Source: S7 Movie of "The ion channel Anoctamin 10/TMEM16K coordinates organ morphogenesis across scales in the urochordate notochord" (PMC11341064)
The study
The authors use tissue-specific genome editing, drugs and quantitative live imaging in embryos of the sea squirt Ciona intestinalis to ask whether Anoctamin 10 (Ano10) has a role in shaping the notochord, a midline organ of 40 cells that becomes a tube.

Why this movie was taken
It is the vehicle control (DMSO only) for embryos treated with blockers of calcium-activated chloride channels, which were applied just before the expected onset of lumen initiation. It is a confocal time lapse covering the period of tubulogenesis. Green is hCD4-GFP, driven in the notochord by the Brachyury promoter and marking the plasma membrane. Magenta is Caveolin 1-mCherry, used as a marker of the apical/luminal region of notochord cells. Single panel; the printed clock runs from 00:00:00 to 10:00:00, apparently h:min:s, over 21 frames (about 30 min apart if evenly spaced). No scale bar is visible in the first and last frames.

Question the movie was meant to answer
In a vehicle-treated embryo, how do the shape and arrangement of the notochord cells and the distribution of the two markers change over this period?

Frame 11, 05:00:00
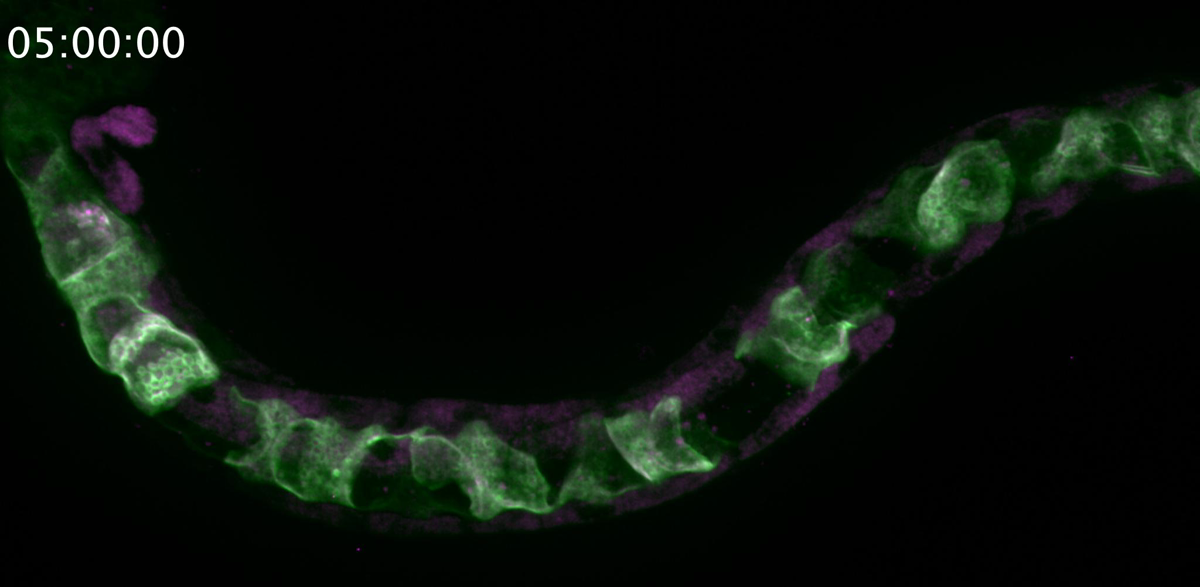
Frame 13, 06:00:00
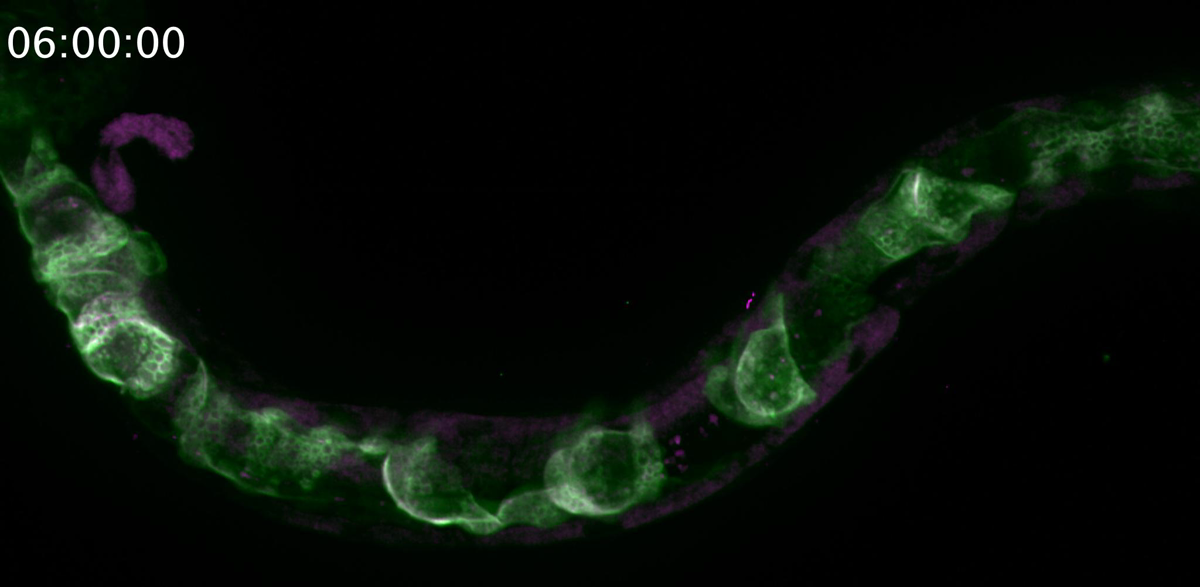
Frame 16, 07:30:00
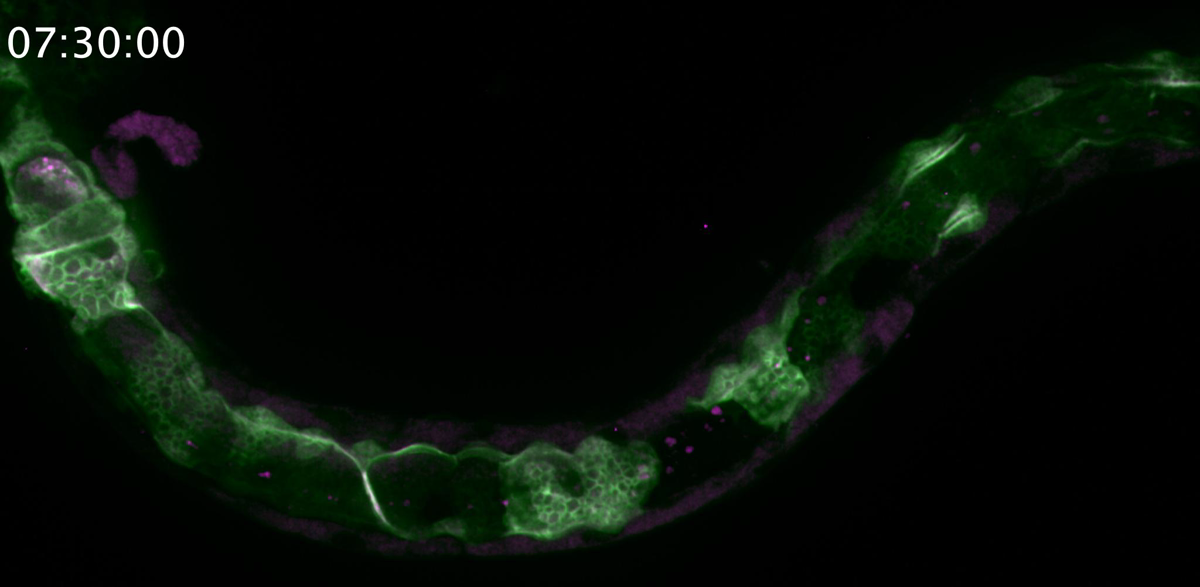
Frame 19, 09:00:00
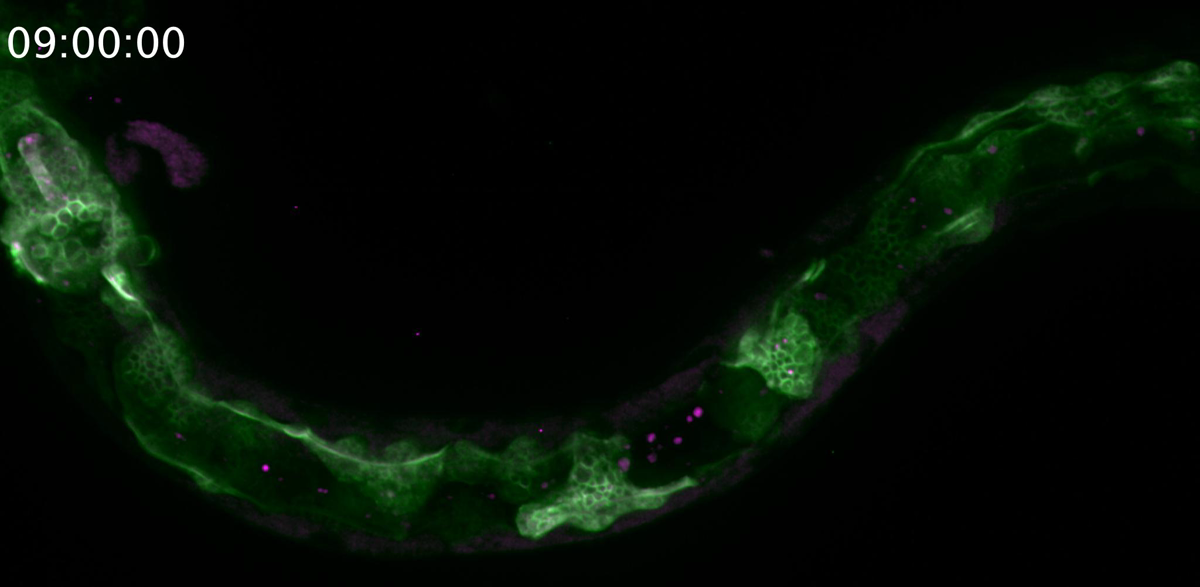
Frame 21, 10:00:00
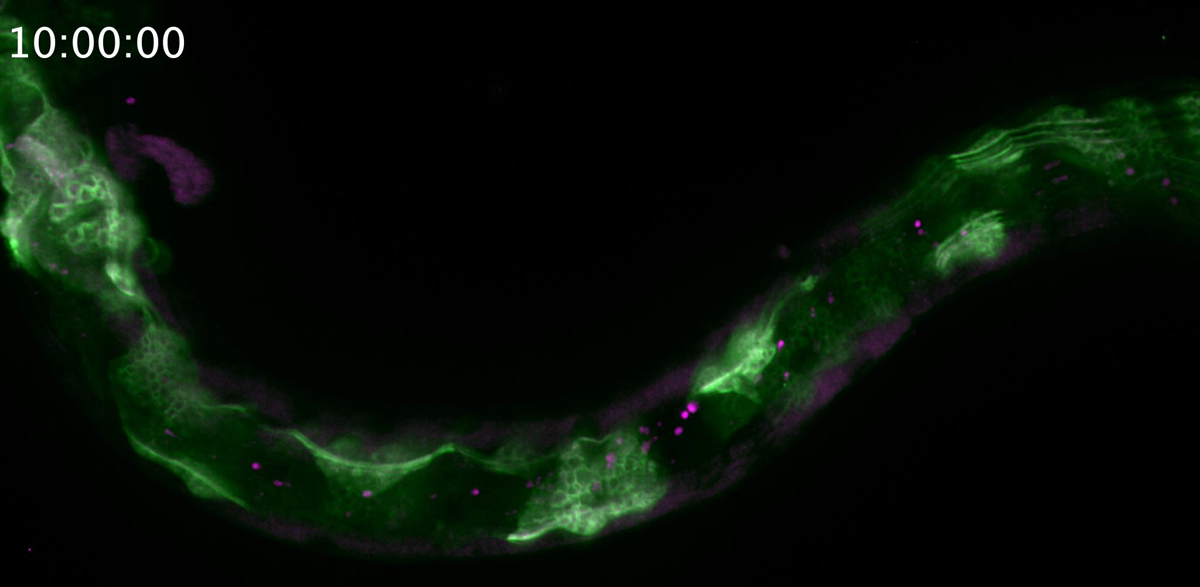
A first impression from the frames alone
A thin-walled CD4-GFP-outlined sphere sits outside the rod and stays in place for about 4 h. Seen: a clear ring, not evident at 05:30, appears against the outer edge of the notochord at 06:00. It persists to 10:00 at almost the same size and position while notochord cells beside it change shape and shift headward. The earlier notes do not mention it. Inference: ordinary blebs retract within minutes, so this could be membrane or cytoplasm that herniated through the notochord sheath and was pinched off or lodged in neighbouring tissue, for example under rising lumen pressure. It could also be a labelled cell outside the notochord or a swollen cell remnant.

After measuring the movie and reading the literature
A lasting membrane balloon beside the sea squirt notochord
In one untreated-control sea squirt embryo, a round membrane outline about a quarter as wide as the notochord is seen at its edge in all nine half-hourly frames over four hours, but the movie cannot show what it is, where it came from or whether it has broken away.

The tests that would settle this could not be run: no z-stack, nuclear label, matrix label or fast time series exists in the files, and I have no calls left. What the ring is, whether it is detached and whether it crossed the notochord sheath are therefore untested.

As the Ciona notochord opens into a tube, its cells stretch, crawl and fill with vesicles. In this DMSO control a thin CD4-GFP ring lies against the concave side of the trunk-end rod. It is one object in one embryo, seen in 9 of 9 frames from 06:00 to 10:00. Its mean outward wall is brighter than its interior and its surroundings in all nine. It is about 30 pixels across, a quarter of the local rod width, or about 5 um if the printed bar is right.

Several measurements go against the first account. The rod-side wall is measurable at most angles in only 2 of 9 frames, where the rod edge contributes; by eye it looks closed only at 08:00. It starts as a longer ellipse overlapping the rod and ends with a second faint arc. Its centre moves about 23 pixels. Its sudden onset is unsafe because the 05:30 frame is blurred: profiles at the site and 38 pixels below are nearly identical. That also weakens my own link to a bulge seen there by eye from 04:00 to 05:00.

I infer a long-lived basal lobe of a notochord cell (about 45%). Rivals are a detached fragment (22%), a misplaced labelled cell (15%) and a projection or z effect (12%). Half-hourly sampling cannot separate one lasting body from repeated blebs at one site.

None of five other movies gave a clear repeat. S1 has filled GFP spheres in all 11 frames from 03:40 to 07:00, but inside the notochord outline. S9 has an early rounded lobe, probably a cell.

The passages and figures I read in the source do not discuss the object. S6 Fig shows this movie without marking it, and Fig 3A shows the S1 spheres unmarked. Text and reviewer files were silent; Fig 8 was not opened and Methods were read in part. The nearest paper, PMC3913557, reports basal blebs that swell in about 27 s and retract in about 3 min. What is left as new is apparent persistence for hours in one object: a modest, probably incidental finding.

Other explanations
(a) Detached membrane-bound fragment lodged beside the rod, 22%. For: looks closed with a dim gap in f17; S1 shows that GFP bodies can persist over 3 h. Against: rod-side wall measurable in most angles in only 2 of 9 frames; S1 spheres are filled and stay within the outline. (b) Separate or misplaced driver-positive cell, 15%. For: mosaic transgene, crowded trunk end, S9 lobe. Against: about 5 um is small, no nucleus-like structure seen; no nuclear label, so not excluded. (c) Part of a rod cell or vesicle, or tissue shifting in z, seen in projection, 12%. For: neighbouring cells are full of ring-shaped vesicles; f12 blur shows a focus or motion change. Against: it lies beyond the rod's visible edge in 9 frames. (d) Dying-cell remnant, repeated separate blebs, or optical artefact, 6%. Against: similar size in frame after frame, clear outward wall.

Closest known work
PMC3913557 (opened by passages) is nearest: basal blebs of Ciona notochord cells, inflation 26.7 s (n=14), retraction 181.5 s, mean size 37.4 um2 (n=17). Same: outward basal membrane bulge of similar scale (about 7 um equivalent diameter). Differs: minutes, not hours. Left as new: only the apparent persistence over nine half-hourly frames, in one object. PMC13042197 preprint (opened by passages): basal blebbing when ERM or matrix attachment is lost; induced, and the passages seen do not describe hours-long bodies. PMC5612238 (abstract only): notochord sheath; context for herniation. PMC11341064 (source, opened): contains the object and S1 spheres without comment in what I read.

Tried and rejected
First circle fit often hit its minimum radius of 8 px, so it is not used for size. Its scores were 0.7-4.7 in f9-f12 and 10.1-27.0 in f13-f21, but f12 is blurred and seeds were placed by eye; a random-position null was not run. I earlier read the f12 blob as a defocused forerunner; the matching profile at y 300 speaks against that, and I withdrew it. The magenta landmark failed as a fixed reference (area falls to 497 in f19). S1 spheres rejected as a repeat (filled, inside the outline); S9 lobe rejected (early, cell-like). First script failed on a missing module.

